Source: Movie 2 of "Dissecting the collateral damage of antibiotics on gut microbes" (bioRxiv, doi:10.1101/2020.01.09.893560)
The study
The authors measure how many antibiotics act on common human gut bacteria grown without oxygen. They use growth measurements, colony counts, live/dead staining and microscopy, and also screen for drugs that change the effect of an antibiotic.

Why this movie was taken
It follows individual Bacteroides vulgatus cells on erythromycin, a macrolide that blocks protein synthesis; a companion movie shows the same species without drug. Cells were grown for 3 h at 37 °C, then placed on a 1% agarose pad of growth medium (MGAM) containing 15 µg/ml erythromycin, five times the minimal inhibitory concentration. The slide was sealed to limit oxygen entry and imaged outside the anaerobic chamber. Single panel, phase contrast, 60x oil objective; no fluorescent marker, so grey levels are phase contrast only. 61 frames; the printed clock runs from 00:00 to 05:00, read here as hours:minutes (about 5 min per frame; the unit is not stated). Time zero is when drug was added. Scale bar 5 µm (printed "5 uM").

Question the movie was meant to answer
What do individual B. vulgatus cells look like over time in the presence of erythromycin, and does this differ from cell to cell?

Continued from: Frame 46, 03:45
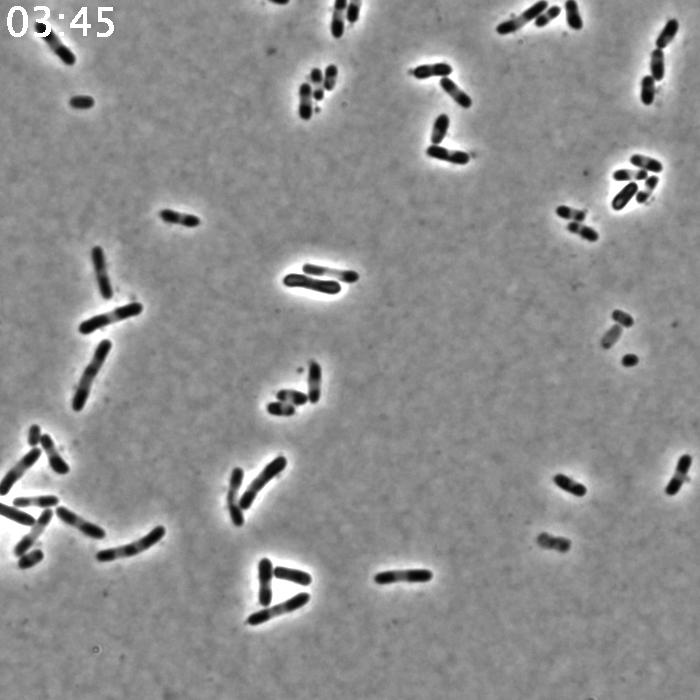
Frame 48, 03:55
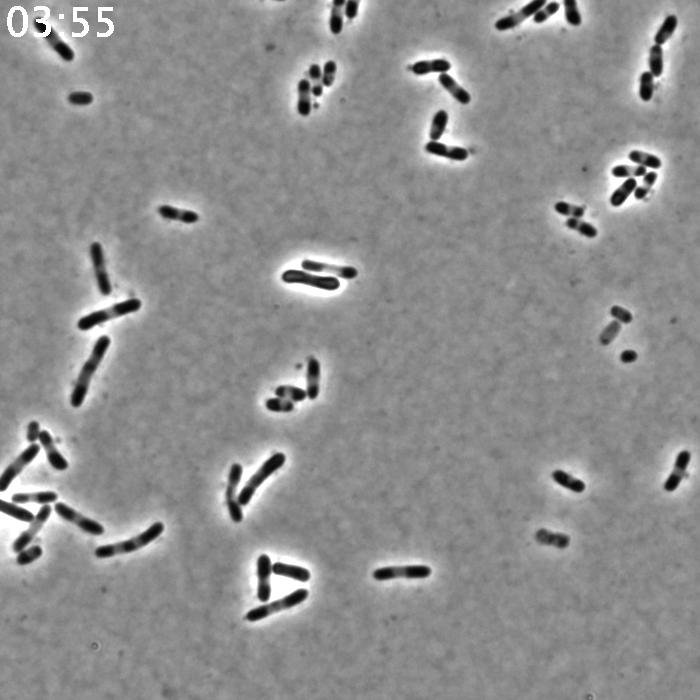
Another holdout fails, leaving the lower rod of the central pair as the clearest intact *B. vulgatus* cell, with the short rod of the triangular trio also still dense. In the four-cell group, the last intact rod keeps its pale core, dark rim and strong halo at 03:45. By 03:50 its pale core has gone and its interior is darker toward the ends, with a paler zone between, and its halo weakens over the next frames. It keeps roughly its length, so the wall probably still holds its shape while the cell loses some water-soluble contents or turgor.

This core darkens as the halo weakens, which supports the previous note's caution: losing dry mass can make a very dense cell look darker, so dark ends need not mean condensed cytoplasm.

Its three neighbours were already banded, so failure timing differs even among touching cells. Cells that failed earlier show no abrupt further collapse, which suggests limited leakage rather than full lysis. Drug-weakened envelope upkeep remains the likelier cause, though no drug-free cells were filmed this late.

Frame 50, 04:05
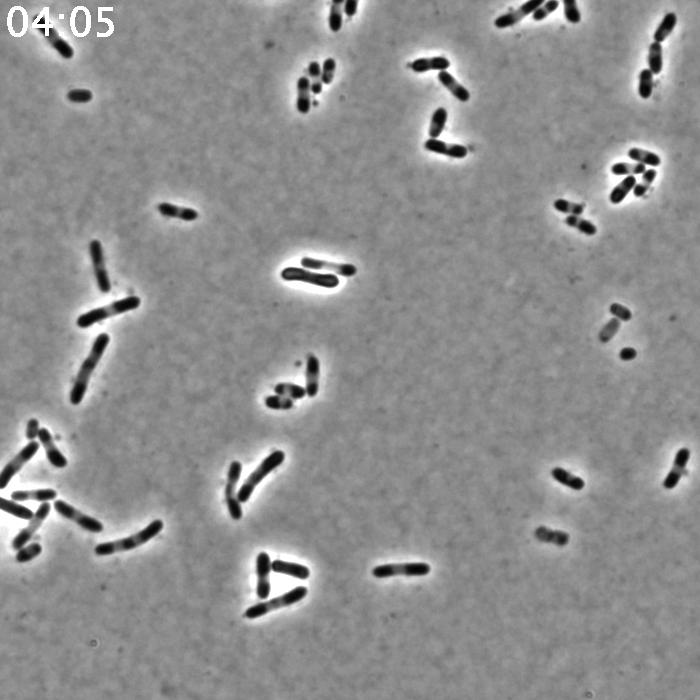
The *B. vulgatus* cells did not visibly change over these ten minutes: no further cell fails, and none elongates or divides. The lower rod of the central pair still has its strong halo, pale core and dark rim, so it probably retains concentrated cytoplasm behind an intact envelope; the short rod of the triangular trio is also still dense. That shows physical integrity more than four hours into the drug, not that they could regrow. The central rod's banded partner lies against it and failed almost two hours ago, so local drug or oxygen levels alone are unlikely to explain the difference; the cells' own wall state or stress history probably matters.

The failed cells keep their bands and outlines, and their dark segments do not spread back into the pale zones. After its abrupt failure each cell changes only slowly, with the wall still holding a rod shape, and shows no sign of repair. The pause probably reflects how few intact cells remain to fail, not recovery from erythromycin.

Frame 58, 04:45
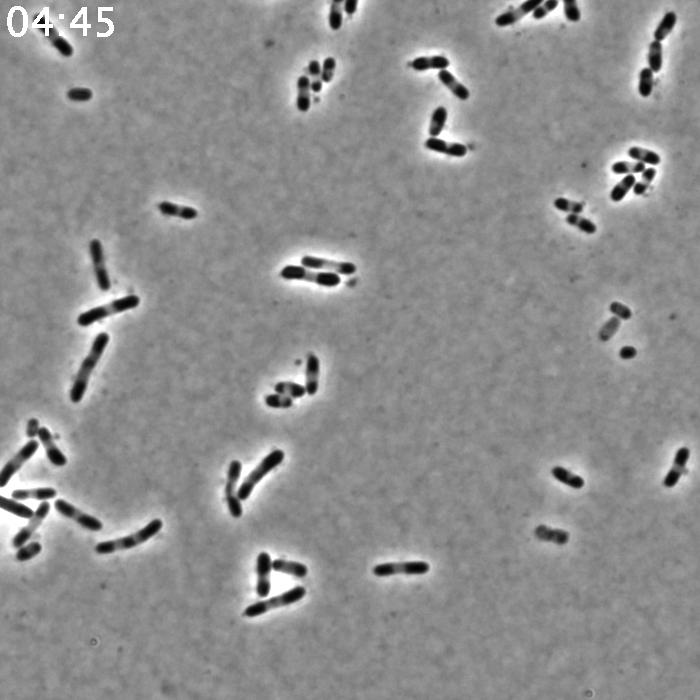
The lower rod of the central pair, the clearest intact *B. vulgatus* cell so far, now fails too. It keeps its pale core and strong halo through 04:30, but by 04:35 its halo has weakened and its interior is two dark bodies around a pale middle. A grey clump appears just off one pole in that same frame and persists at 04:45, which supports escape of cell material through a breach near that end. The rod keeps its length, so the wall probably still holds its shape.

The short rod of the triangular trio failed slightly earlier, between 04:20 and 04:25, becoming paler in the middle with a dimmer halo and a little grey material at its flank.

More than four hours of blocked growth therefore delayed failure rather than preventing it. Drug-free cells of the same species grow and divide without such bands for as long as they were filmed, to 02:45. Widespread envelope damage therefore suggests that erythromycin does more than stop growth here, but only colony counts can show death.

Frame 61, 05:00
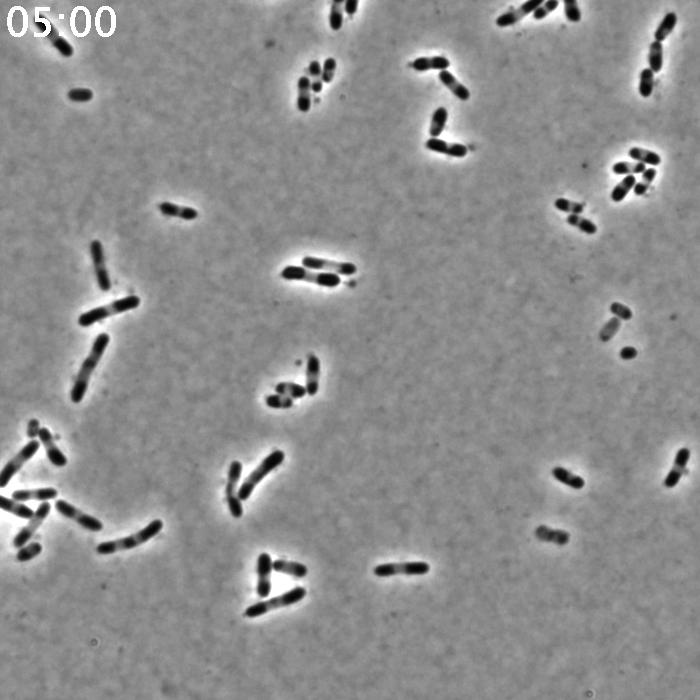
The *B. vulgatus* cells did not visibly change in these last 15 minutes: none elongates, divides, develops a new band or fades to a ghost. The lower rod of the central pair, last to fail, keeps its two dark bodies and pale middle at unchanged length. The clump off its pole persists and becomes only slightly more compact, so it is probably membrane or aggregated protein rather than freely diffusing cytoplasm.

Failed cells, some banded for hours, keep a rod shape, so the wall probably still supports them while much cytoplasm stays trapped. They have nevertheless shrunk slowly: the uppermost column rod is now about a fifth shorter than just before it failed, as expected from lost turgor and continued slow loss, though dimmer edges may exaggerate this. A few very short cells, including one isolated rod, show no clear band and have had weak halos since time zero, so their state is uncertain.

Over five hours, cells shared one severe growth block but failed abruptly at very different times, from 30 minutes to over four and a half hours. Gradual loss of envelope upkeep without new protein fits this delay. Drug-free cells stayed healthy to 02:45, so oxygen alone is unlikely, but appearance alone cannot establish death.

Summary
Erythromycin stalls ribosomes, starving *B. vulgatus* of the new protein needed for growth, division and envelope upkeep. No rod visibly divides over five hours.

Growth is severely restricted but not absent. By 00:30 rods have gained about 2-9% in length, while drug-free cells in the companion movie gain about 80% in area and divide, doubling about every 35 minutes on the same clock. The lower rod of the central pair and the tilted rod above the triangular trio eventually gain roughly a quarter; most others gain less, and lengthening nearly stops after about 02:15.

From 00:30, rods fail abruptly. Halos weaken, interiors break into dark and pale zones, and grey material sometimes appears alongside. About a quarter of the cells followed have failed by 01:55 and half by 02:30-02:35; about nine fail between 02:30 and 02:40. The last clear holdout fails between 04:30 and 04:35. Failed cells persist to 05:00 as rod-shaped remains that slowly shorten, which suggests partial loss of contents and turgor inside a surviving wall. Failed envelope upkeep could explain the delay.

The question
The movie answers the descriptive question clearly. Cells start mostly dense and smooth (00:00), then become banded or segmented at different times. By 01:55 failed and intact cells coexist, even in contact. At 03:45 the central pair holds one pale, failed rod against one intact rod with a strong halo; by 05:00 both have failed. Cells also differ in residual growth and in where bands and leaks appear. A few cells were pale, mottled or weakly haloed at the start and barely change.

The companion movie helps with cause: drug-free cells on a similar pad keep growing and dividing to 02:45 without such bands, so oxygen or pad stress alone is unlikely. That control ends at 02:45, by when about two-thirds of the treated cells have failed, and its dense growing colonies may also use up oxygen that non-growing cells cannot. Phase contrast cannot establish death.

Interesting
1. *Failure time is not simply set by growth or size.* Two of the longest-surviving rods elongated most, but the isolated straight rod gained only about 4% and lasted until 03:15, while the upper rod of the central pair gained nearly 20% and failed by 02:15. Early elongation and starting length show no clear relation to failure time among the 17 rods compared. Residual growth itself is certain; in other work erythromycin lets some proteins be made (PMC5915450). Test: track many more cells with a nascent-protein label.

2. *Shortening with shape retained.* The uppermost column rod and the upper rod of the central pair lose about 15-20% of their length between failure and 05:00, yet stay rod-shaped, as if turgor is lost but the wall holds. Moderately sure, since a weaker halo also shifts apparent edges. Test: membrane and wall dyes, osmotic shock, and DNA stain to see whether dark segments contain nucleoids.

3. *Persistent specks beside failed cells.* Compact material appears as cells fail and stays near the L-shaped trio's upright rod, the pole of the bent pair's upper rod and the pole of the last rod in the central pair. It could be membrane blebs or aggregated protein marking the breach. The specks are clear; their identity is a guess. Test: membrane dye with propidium iodide, or cryo-electron tomography, with and without drug under strict anaerobiosis.

